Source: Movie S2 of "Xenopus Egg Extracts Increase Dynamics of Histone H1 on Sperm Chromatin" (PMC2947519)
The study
The authors add Xenopus sperm nuclei, which lack histone H1, to either plain buffer or metaphase-arrested (CSF) Xenopus egg extract, and compare how H1 binds the chromatin, with or without added import chaperones such as RanBP7.

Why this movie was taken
It is the FRAP (fluorescence recovery after photobleaching) recording for egg extract without added RanBP7; companion movies show buffer and extract plus RanBP7. Green is H1A-GFP, a somatic H1 fused to GFP, added at about 1 µM; the green mass is sperm chromatin in the extract. Confocal, 60X oil objective, single panel. A 488 laser at full power is applied for 3 s to a circle 1–2 µm across on the chromatin; the bleached spot is not marked. Elapsed time 30 s over 100 frames, so about 0.3 s per frame if evenly spaced. No clock or scale bar. Caption and file order agree on the identity; no label in the frames confirms the condition.

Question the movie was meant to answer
What happens to H1A-GFP fluorescence in the bleached area over time when the chromatin is in egg extract?

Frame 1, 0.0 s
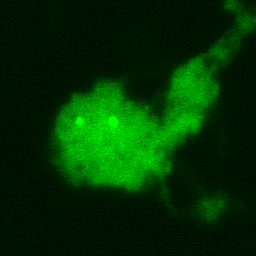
The system is Xenopus sperm chromatin decondensed in metaphase-arrested egg extract, with H1A-GFP as the reporter of linker histone. Sperm DNA arrives without H1. In egg extract generally, nucleoplasmin strips sperm basic proteins and supplies H2A–H2B, building nucleosomes (PMC1479337); H1 then binds at the nucleosome where DNA enters and exits, its basic tail contacting linker DNA. CSF arrest keeps Cdk1 active and prevents nuclear envelope assembly, so no membrane separates H1 from chromatin, but other work finds that abundant importin β in egg extract sequesters somatic H1 and limits its binding to mitotic chromosomes (PMC8416026). Extract also holds the egg's own linker histone and acidic chaperones; nucleoplasmin itself binds H1 tightly (PMC4997359). All of these could compete for, or release, H1.

FRAP asks whether bound H1A stays put or exchanges: bleached molecules must leave and fluorescent ones replace them for the spot to refill.

At this point H1A-GFP is already concentrated on the chromatin, which shines far above the nearly dark extract, so most visible H1A is bound. The chromatin forms a lobed, swollen mass continuous with a thick extension and thin strands, with H1A spread broadly through it. Two compact foci are much brighter; they may be local H1A–chromatin aggregates, though a laser effect cannot be excluded. No clear bleached circle is evident, so this is probably the pre-bleach state.

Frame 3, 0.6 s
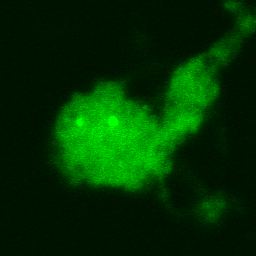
H1A-GFP stays in a steady state on the chromatin over these 0.6 s. The lobed mass, its extension and the thin strands keep the same shape and overall brightness, apart from frame-to-frame noise, and no bleached circle has appeared. This fits a pre-bleach baseline.

A constant signal does not mean the H1A molecules are fixed. If H1A leaves and rebinds at equal rates, the chromatin looks just as stable as if every molecule were locked to its nucleosome, and only bleaching can separate the two. The unchanged chromatin outline is useful here, because later changes in a spot could then be assigned to H1A rather than to drifting chromatin.

The two bright foci hold their positions within the mass, as expected for dense H1A–chromatin clumps anchored there. Because the chromatin itself is not moving, this does not rule out a stationary laser effect.

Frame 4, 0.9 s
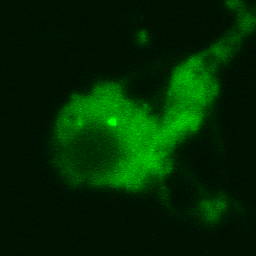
The laser has now destroyed the GFP on H1A in one round patch of the main chromatin lobe, so this is effectively time zero for recovery. The centre of the patch falls to about a sixth of its earlier signal while the lobe keeps its outline, so the chromatin is still there, and its H1A is probably still bound but no longer fluorescent. A 3 s bleach cannot fit in 0.3 s, so the real gap is probably longer than labelled.

The patch fades gradually into its surroundings, and chromatin toward the lobe's outer edge also drops to about 60%. Spread of the laser light could explain this, but so could H1A exchanging during the bleach, with dark molecules leaving and fluorescent ones entering. The distant extension keeps about 93% of its signal, so the loss is mostly local.

Of the two foci bordering the patch, one clearly dims yet still stands out from the chromatin around it, while the other stays bright. The brighter focus is at the detector's ceiling before and after the bleach, so it may have lost H1A-GFP unseen. A focus that can be bleached is more likely an H1A-rich clump than a laser effect.

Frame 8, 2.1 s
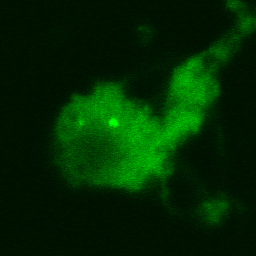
H1A is exchanging on the chromatin within about a second. The centre of the bleached patch rises from about 18% to 28% of its pre-bleach signal, and the patch lifts across its whole width, with its inner margin only slightly ahead of its centre. Just outside it, the still-bright chromatin loses a few per cent while the distant extension holds steady. The lobe outline and the bright foci hold their places, so H1A is moving rather than the chromatin. Reversible GFP dimming could also lift the whole patch together, but would not by itself take signal from the neighbouring chromatin.

Fluorescent H1A probably leaves nearby binding sites, diffuses briefly and rebinds inside the patch, while dark H1A moves out. The neighbours' loss suggests that surrounding chromatin is one source; the lobe as a whole also gains slightly, so a dilute pool in the extract, or chromatin above and below the focal plane, could contribute too. In mouse cell nuclei, somatic H1 subtypes recover with half-times of about 16 s or longer (PMC4810752), so binding here looks weaker. Competition from importins or acidic chaperones, or Cdk1 phosphorylation of H1A, could loosen it, but this movie cannot tell which. Recovery is incomplete, so any immobile fraction is still unknown.

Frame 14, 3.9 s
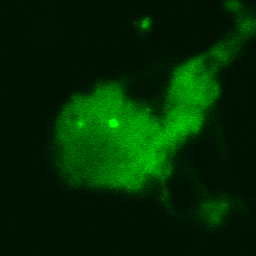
H1A keeps exchanging, and within about 3 s of the bleach roughly two fifths of the patch's contrast with the chromatin bordering it has gone. The centre reaches about 40% of its pre-bleach signal, and the patch becomes a blurred dip, still deepest near its centre. The dip grows shallower without clearly widening, so H1A is being replaced across the patch rather than only pushing in from its rim. A large part of the H1A in the patch is still unreplaced: these may be molecules still on their way out or a slower-exchanging fraction, and only a later plateau can separate these.

Beside the weaker focus, a small dark gap stays visible while the patch fills. It is probably a space poor in chromatin, which suggests that the refilling signal is H1A binding to chromatin rather than glow spreading everywhere. The weaker focus flickers but brightens along with the chromatin around it, so it gives no sign that H1A in that clump exchanges more slowly.

In the extract, a small H1A-bearing particle jitters and passes in and out of focus, probably by Brownian motion. It never touches the lobe, so it is not feeding the recovery.

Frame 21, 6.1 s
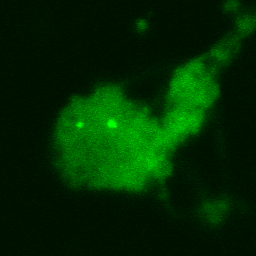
H1A exchange continues to fill the bleached patch, but more slowly than in the first seconds. The centre passes half of its pre-bleach signal, leaving a shallow dip with no sharp edge, still about a quarter below the chromatin bordering it. Recovery is therefore unfinished, and an immobile fraction cannot yet be judged. A broad gradient also remains: chromatin on the lobe's bleached side stays dimmer than chromatin near the extension.

The lobe's total H1A signal has risen by about a seventh since the bleach, while the unbleached far side has hardly dimmed. Mixing within the visible section cannot produce that gain, so some fluorescent H1A probably arrives from the extract or from chromatin outside the focal plane, although a slight focus change could add to it. Bleaching also destroyed part of the fluorescent H1A pool, so full return to the starting brightness need not occur even if every molecule is mobile.

The weaker focus becomes brighter and more compact, possibly because fluorescent H1A is entering that clump. However, the neighbouring dark gap fades and a thin strand dims over the same period, so a slight focus shift is an equally good explanation. The gap's loss also weakens my earlier use of it as evidence for chromatin-bound recovery.

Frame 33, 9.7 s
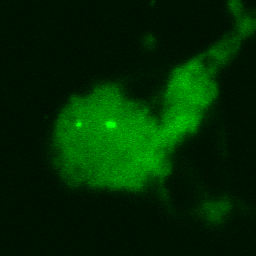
H1A has now spread through most of the bleached lobe, but exchange is not finished. About 9 s after the bleach, the former patch is hard to tell from its surroundings by eye, yet its centre is still near 60% of its pre-bleach signal, against about 72% in the chromatin around it. Most of the contrast is gone, so most H1A there is exchangeable, while the shallow dip that remains could be slower molecules or simply incomplete mixing.

The lobe's gradient toward the extension is also shallower. Repeated release and rebinding would do this by carrying fluorescent H1A in from the neighbouring chromatin while bleached molecules spread outward. The lobe's extension-side chromatin loses about 7% of its original signal and the extension about 5%, as sharing a depleted pool predicts, but imaging bleach or focus could contribute.

The weaker focus stays bright even as a small dark gap reappears beside it. This modestly favours fluorescent H1A having entered that clump, although focus changes remain possible. The chromatin outline barely shifts, so H1A moves through a stable scaffold.

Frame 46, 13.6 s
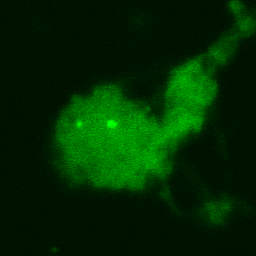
H1A exchange is slowing toward an even distribution but still has a measurable effect over these 4 s. The centre of the former patch rises from about 60% to 66% of its pre-bleach signal, while the chromatin around it barely changes, so it now lies only about a tenth below its surroundings. That slow closing shows that release and rebinding are continuing, and that some of the missing signal was H1A still being replaced rather than immobile. Chromatin near the extension continues to dim slightly as the bleached side gains, as expected if the lobe is sharing its remaining fluorescent H1A, although imaging bleach would also dim it.

The weaker focus remains bright with its dark gap still visible, so its gain is sustained and fits H1A having entered that clump, though it stays dimmer than its neighbour.

The chromatin scaffold holds its shape, apart from small edge and strand changes that could be gentle motion or focus shift. A free H1A-bearing particle brightens in the extract, then fades within about a second without touching the chromatin, as expected for Brownian drift through the focal plane. Near the end a second, smaller particle appears on the opposite side of the lobe.

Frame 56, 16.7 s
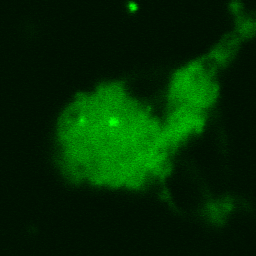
H1A recovery is now approaching its plateau. The former bleached patch matches the chromatin around it to within about 8%, and its centre gains only a few per cent over these 3 s, to about 69% of its pre-bleach signal. About 16 s after the bleach the patch is no longer a separate dip; what remains is a faint gradient toward the brighter extension, so exchange within the lobe is nearly complete while exchange with the rest of the chromatin lags.

The lobe, the extension and the detached chromatin clump all shift sideways by a similar small amount, so this is probably a shared drift of the sample or gentle flow of extract rather than chromatin flexing. Both bright foci travel with the lobe, which argues against a stationary laser effect and favours clumps anchored in the chromatin. The weaker focus flickers and ends dimmer while the gap beside it looks larger, so its earlier gain may owe more to focus than I suggested.

A free H1A-bearing particle drifts into focus in the extract and becomes about as bright as the foci. It is probably an H1A-rich aggregate, perhaps with DNA fragments, and the foci could be similar aggregates stuck to chromatin.

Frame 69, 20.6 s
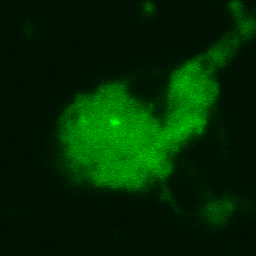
H1A stays evenly spread through the lobe about 20 s after the bleach, with no distinct dip where the laser struck. The patch holds within about a tenth of its surroundings and does not gain visibly over these 4 s, so a large slow-exchanging fraction confined to the patch is unlikely, but a small one could hide in this difference. Ongoing release and rebinding remains an inference, because mixed dark and fluorescent molecules leave no visible trace.

What changes is the chromatin's position. The lobe's outer margin pulls slightly inward, its lower outer corner fades, and the weaker focus drops almost to the level of its surroundings while its neighbour stays bright. H1A leaving that clump could dim it, but a soft lobe tilting slightly out of the focal plane explains both the focus and the margin more simply. The weaker focus is therefore poor evidence either way, and I withdraw my earlier suggestion that its gain showed H1A entering.

H1A-bearing particles in the extract wander and flicker without reaching the chromatin, consistent with Brownian motion. Besides the brightest one, a smaller particle crosses on the opposite side of the lobe and a third, blurred one appears late; near 20 s three are in view at once.

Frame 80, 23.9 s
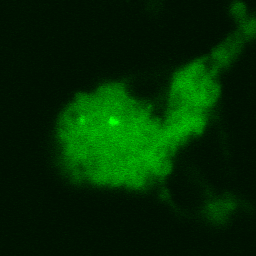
H1A remains evenly spread through the former bleached patch about 23 s after the bleach. The patch and the chromatin around it both brighten by a few per cent, so this gain is mostly focus rather than new recovery; relative to its surroundings the patch edges up only slightly, to within about 6%. The mobile H1A in the lobe has probably almost finished redistributing.

The chromatin itself shifts slightly. The lobe's outer margin returns outward, its faded outer corner becomes visible again, and the weaker focus regains brightness over the last second or so. These regions dimmed together earlier and now recover together, which supports the lobe tilting through the focal plane rather than H1A leaving and re-entering that clump. The extension and the detached clump both shift a little away from the lobe, as expected for soft, loosely tethered chromatin.

In the extract, the brightest free H1A-bearing particle flashes repeatedly to nearly the brightness of the foci, then fades from view within about a second. Brownian motion through the focal plane explains this, and it never meets the chromatin.

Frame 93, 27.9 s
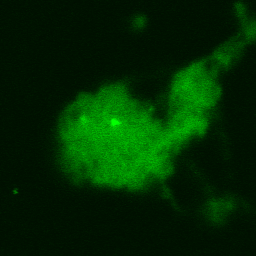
H1A holds its plateau to about 27 s after the bleach. The former bleached patch stays at about 72% of its pre-bleach signal and within about 6% of the surrounding lobe, with no dip returning. Half of the recovery took under 4 s and the slow tail ran to roughly 16–23 s, so only the last several seconds are a true flat stretch. This supports the reading that most H1A in egg extract binds reversibly, although a small immobile fraction is not excluded.

The lobe and extension shift slightly together, carrying the brighter focus with them, while the detached clump hardly moves. The weaker focus softens again, as expected if soft chromatin keeps flexing through the focal plane.

In the extract, one H1A-bearing particle comes into sharp focus, then blurs into a faint disc, while a smaller one again appears on the opposite side of the lobe, where one was seen before. Neither touches the chromatin.

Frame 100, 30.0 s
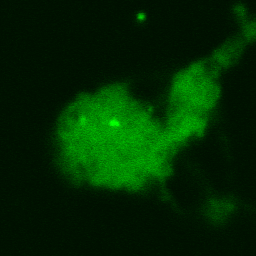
H1A ends the recording at its plateau, with the former bleached patch within about 5% of the lobe around it about 29 s after the bleach. The patch, the lobe and the extension all dim by about 3% together in these last seconds, as imaging bleach or focus would produce, so this is not H1A leaving the patch. The lobe and extension shift only slightly, and the weaker focus flickers without lasting change, so the chromatin remains a stable scaffold.

The movie's answer is that H1A in the bleached area recovers mostly within seconds, with a half-time just under 4 s, and keeps creeping up for another ten seconds or more before levelling off at about 70% of its starting brightness. Most of it therefore binds reversibly in egg extract. Why it exchanges so readily is not shown: importins, other chaperones, phosphorylation or weak, non-specific DNA binding are all possible. This recording alone cannot attribute the mobility to extract; that needs the buffer recording.

In the extract, the smaller H1A-bearing particle vanishes within about half a second, while the other blurs and then sharpens again, as Brownian motion through the focal plane would produce.

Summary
Xenopus sperm chromatin arrives without H1. In metaphase egg extract, H1A-GFP concentrates on the decondensed chromatin, leaving the surrounding extract nearly dark (0.0–0.6 s). By 0.9 s the laser has cut H1A-GFP signal at the centre of one patch of the main lobe to about a sixth, while the chromatin keeps its outline. Fluorescent H1A then replaces bleached H1A across the patch: its centre reaches about 28% of the starting signal by 2.1 s, 40% by 3.9 s, 52% by 6.1 s, 60% by 9.7 s and 66% by 13.6 s. It levels off near 70% from about 17–24 s to 30.0 s. A gradient between the lobe and the extension flattens more slowly and is not gone at the end.

The chromatin only drifts and flexes slightly, so H1A moves through a nearly stable scaffold. H1A probably unbinds, diffuses briefly and rebinds, remaining enriched on chromatin although individual molecules are mobile. Importins, acidic chaperones, Cdk1 phosphorylation or weak non-specific DNA binding could each contribute to this mobility; the movie does not separate them. In other work, importin β sequesters somatic H1 in egg extract (PMC8416026) and nucleoplasmin binds H1 tightly (PMC4997359).

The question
H1A-GFP fluorescence in the bleached area recovers quickly, with a half-time just under 4 s, and ends within about 5% of the chromatin around it. The 0.9 s frame shows the loss, 2.1–9.7 s most of the refilling, 9.7–16.7 s a slow tail, and the later frames the plateau. The movie answers clearly that most H1A is exchangeable in extract within seconds. It answers only partly how much: the patch ends near 70% of its starting brightness and about 83% of its pre-bleach level relative to the extension, the 3 s bleach is missing from the labelled times, and a small immobile fraction cannot be excluded. The companion buffer movie shows the contrast: the bleached gap stays at about 4% for all 30 s, which argues against reversible GFP dimming as the source of recovery here. Extract, or the decondensed nucleosomal state it produces, is therefore associated with the mobility; the two are not separated, because the chromatin in buffer remains a compact rod.

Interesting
1. The bleached dip fills across its whole width and becomes shallower without widening, while the bright chromatin just outside it dims. Neighbouring chromatin probably supplies H1A, but simple inward diffusion should also broaden the dip, so release and rebinding with a fast-mixing free pool may matter. Moderately sure; the lobe's edges limit how far a dip can spread. Vary spot size, and compare half-lobe with whole-lobe bleaching.

2. The lobe's H1A signal rises from about 65% to 74% of its starting level within about 5 s of the bleach, then stays there. Mixing within the visible section cannot add signal, so some H1A probably enters from extract or from chromatin outside the focal plane. Low to moderate confidence: focus changes contribute, and the detached clump, well away from the bleach, loses about a quarter of its signal by the end. Bleach the whole lobe, and image unbleached chromatin identically.

3. H1A forms bright foci in the chromatin, and several H1A-bearing particles, up to three at once, drift through the extract. Both could be H1A aggregates, perhaps with DNA or RNA. Fairly sure the foci are chromatin-anchored, since they move with the lobe; unsure of their composition or exchange, because the weaker one changes with focus and the brighter one is at the detector's ceiling. Stain DNA, add nucleases, and bleach single foci in z-stacks.

